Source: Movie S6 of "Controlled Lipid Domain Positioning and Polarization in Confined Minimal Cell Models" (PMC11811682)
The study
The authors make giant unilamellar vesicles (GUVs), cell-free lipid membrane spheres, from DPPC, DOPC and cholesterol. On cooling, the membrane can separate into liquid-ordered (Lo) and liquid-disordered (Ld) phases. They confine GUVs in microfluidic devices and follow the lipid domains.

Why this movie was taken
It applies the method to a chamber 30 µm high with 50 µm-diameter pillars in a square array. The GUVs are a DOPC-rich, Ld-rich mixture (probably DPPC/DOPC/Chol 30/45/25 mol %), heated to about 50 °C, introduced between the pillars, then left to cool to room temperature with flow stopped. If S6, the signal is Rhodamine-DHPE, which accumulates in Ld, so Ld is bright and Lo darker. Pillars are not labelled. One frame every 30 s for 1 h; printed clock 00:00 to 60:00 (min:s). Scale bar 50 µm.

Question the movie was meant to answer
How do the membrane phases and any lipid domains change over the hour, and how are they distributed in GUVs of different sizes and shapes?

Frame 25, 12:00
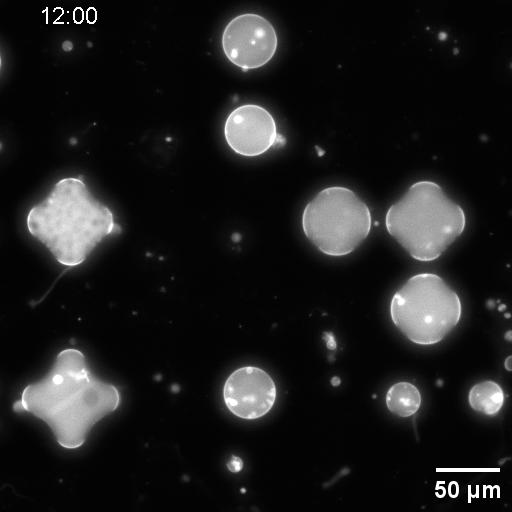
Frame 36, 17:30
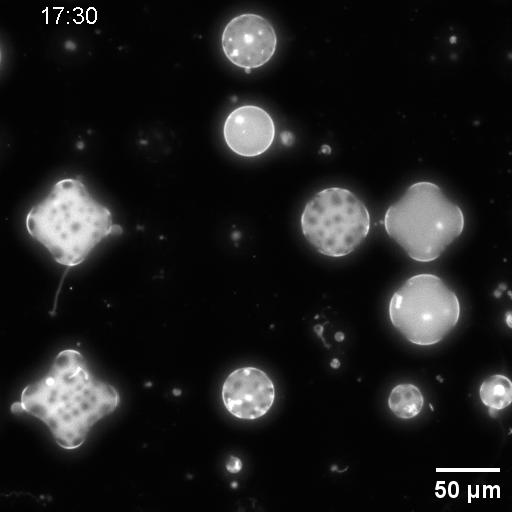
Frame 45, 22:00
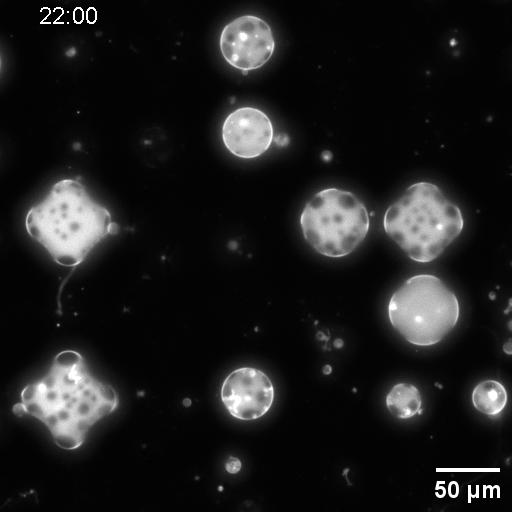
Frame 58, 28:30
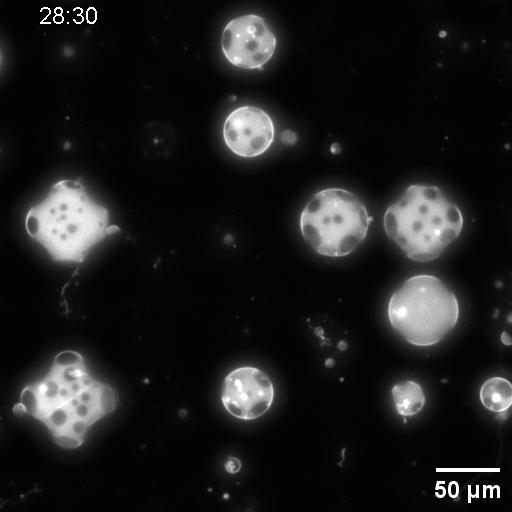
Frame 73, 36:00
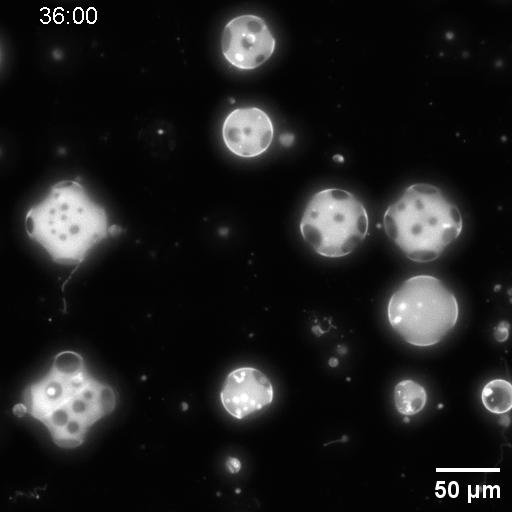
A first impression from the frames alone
Small face domains nearly stop moving and merging while lobe caps keep growing. Seen: after the demixing burst, the domains coarsen to a cluster of small Lo spots that keeps almost the same layout from about 28:30 to 60:00, with one clear fusion near 52:00. Established: line tension favours merging, and free micrometre-scale domains on GUVs normally diffuse. Inference: drag in a thin water film or pinning to the wall could hold them; elastic repulsion between slightly bulged domains is an alternative that should still allow jiggling.

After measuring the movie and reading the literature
Face domains in squeezed vesicles move very slowly
In the two squeezed vesicles where it could be measured, lipid patches on the flat, wall-facing side still wander, but an estimated 50 to 90 times more slowly than theory predicts for a free vesicle; whether the wall is the cause was not tested.

The test this claim most needs was not made: no unconfined vesicle from the same batch was tracked, because my comparison regions were misplaced. That confinement causes the slowing is therefore untested.

When a lipid vesicle demixes, small patches of one liquid phase normally wander, meet and fuse. On the wall-facing side of the tethered four-lobed vesicle this nearly stalls. About eight ordered-phase spots at 28:30 became about six at 60:00, in nearly the same layout. One pair fused near 51-52 min and one spot left the cluster. Spot distances held within about 0.6 µm over 20 min.

The spots are not frozen. Relative mean squared displacement climbs from 0.37 µm² at 30 s to 1.3 µm² at 10 min, above a simulated localisation floor of 0.05-0.14 µm². The diffusion coefficient is about 0.0013 µm²/s; my free-membrane estimate is about 0.1.

Only one other vesicle gave usable tracks, making 2 of 2. In S2 the phases are reversed, yet three spots diffuse at about 0.001 µm²/s. A third vesicle agrees by pair distance alone. Slow, continuing motion in both phase arrangements argues against permanent pinning and against one phase sticking to the wall. I favour friction through a thin water film, at about 50%; the Evans-Sackmann picture would need a film of order 5-15 nm, which is inferred and not measured.

Several results go against a simple reading. The tethered vesicle's displacement flattens at long times, as does one of the three S2 spots, which drag alone does not predict; repulsion or caging may contribute. The expected strong size dependence is absent or weak. In S2 the layout itself changes, with two spots separating from about 11 to 16 µm. S4 tracks gave large apparent motion that I judge to be noise. A neighbour's face spot moved about 10 µm and joined a cap within minutes. Growth of the caps is not confirmed: projected cap area shows no trend after about 24 min.

The paper already mentions kinetic trapping of body domains far from the free region, and Figures 2, 5 and S5 show leftover face domains, but it does not measure mobility or name wall drag. Slowing near a support is established theory. What is left is a mobility measurement in two vesicles: a new case of a known kind. The next test is to track domains against radius in free vesicles of the same batch, and in taller chambers.

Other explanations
1. Elastic repulsion or caging between slightly bulged domains: about 20%, alone or on top of drag. FOR: jiggling at preserved spacing and MSD flattening in S6, flattening of S2 spot c. AGAINST: the S2 mean shows no plateau; B and C drew together and fused; the paper says little excess area exists for bulging; repulsion alone does not slow short-time motion this much.
2. High membrane viscosity of the cooled lipids with no wall effect: about 15%. Not excluded, since no free GUV was tracked. AGAINST: similar slowness with either phase continuous (one GUV each); a review reports that free-GUV domains of the same lipid types follow, for Lo in Ld, the 1/R law.
3. Pinning to wall defects: about 10%. FOR: small spot H barely moves beyond its 30 s value (0.32 to 0.57 µm² over 600 s). AGAINST: jiggle is above the localisation floor; S2 spots diffuse and drift together; a neighbour's spot left its face.
4. Imaging artefact: about 3%. Drift was removed by common-mode subtraction; 30 s sampling cannot make fast spots look fixed.

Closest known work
Nearest opened: PMC11811682 (source; read in full). Same: leftover body domains, called kinetic trapping. What is left as new: a measured mobility for face domains in 2 GUVs, and the suggestion (untested) of wall-film drag.
PMC6023006 (Block 2018 review; opened in passages). Same: Evans-Sackmann theory predicts 1/R² slowing near a support; it cites Cicuta 2007 for domains in free DOPC/DPPC/cholesterol GUVs. Differs: no GUVs pressed against passivated channel walls in the passages read; says experimental tests near supports are few.
PMC10413950 (bilayers on PDMS) and PMC3565373 (adhesion-induced phase behaviour): abstract openings only; nothing on micrometre-domain mobility seen.
Trapped-coarsening and domain-repulsion papers are known from memory only; searches did not retrieve them.

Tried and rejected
First tracker slipped between spots; replaced by bounded Gaussian fits. Track D is noisy; track C is valid only before the fusion. S4 tracking gave MSD 2.2 µm² at 20 s levelling at about 4 µm², which on its face is faster short-time motion; centroids jump on small noisy spots, so I treat it as noise-limited, without a noise simulation. Pattern correlation is invalid for the round, small and lower-left GUVs because my centres were misplaced; only the tethered and right four-lobed rows are on target. Automatic search for the migrating neighbour spot failed, so that event rests on the montage. Upper versus lower face cannot be told from epifluorescence. All 40 calls are used, so the free-GUV control could not be rerun.

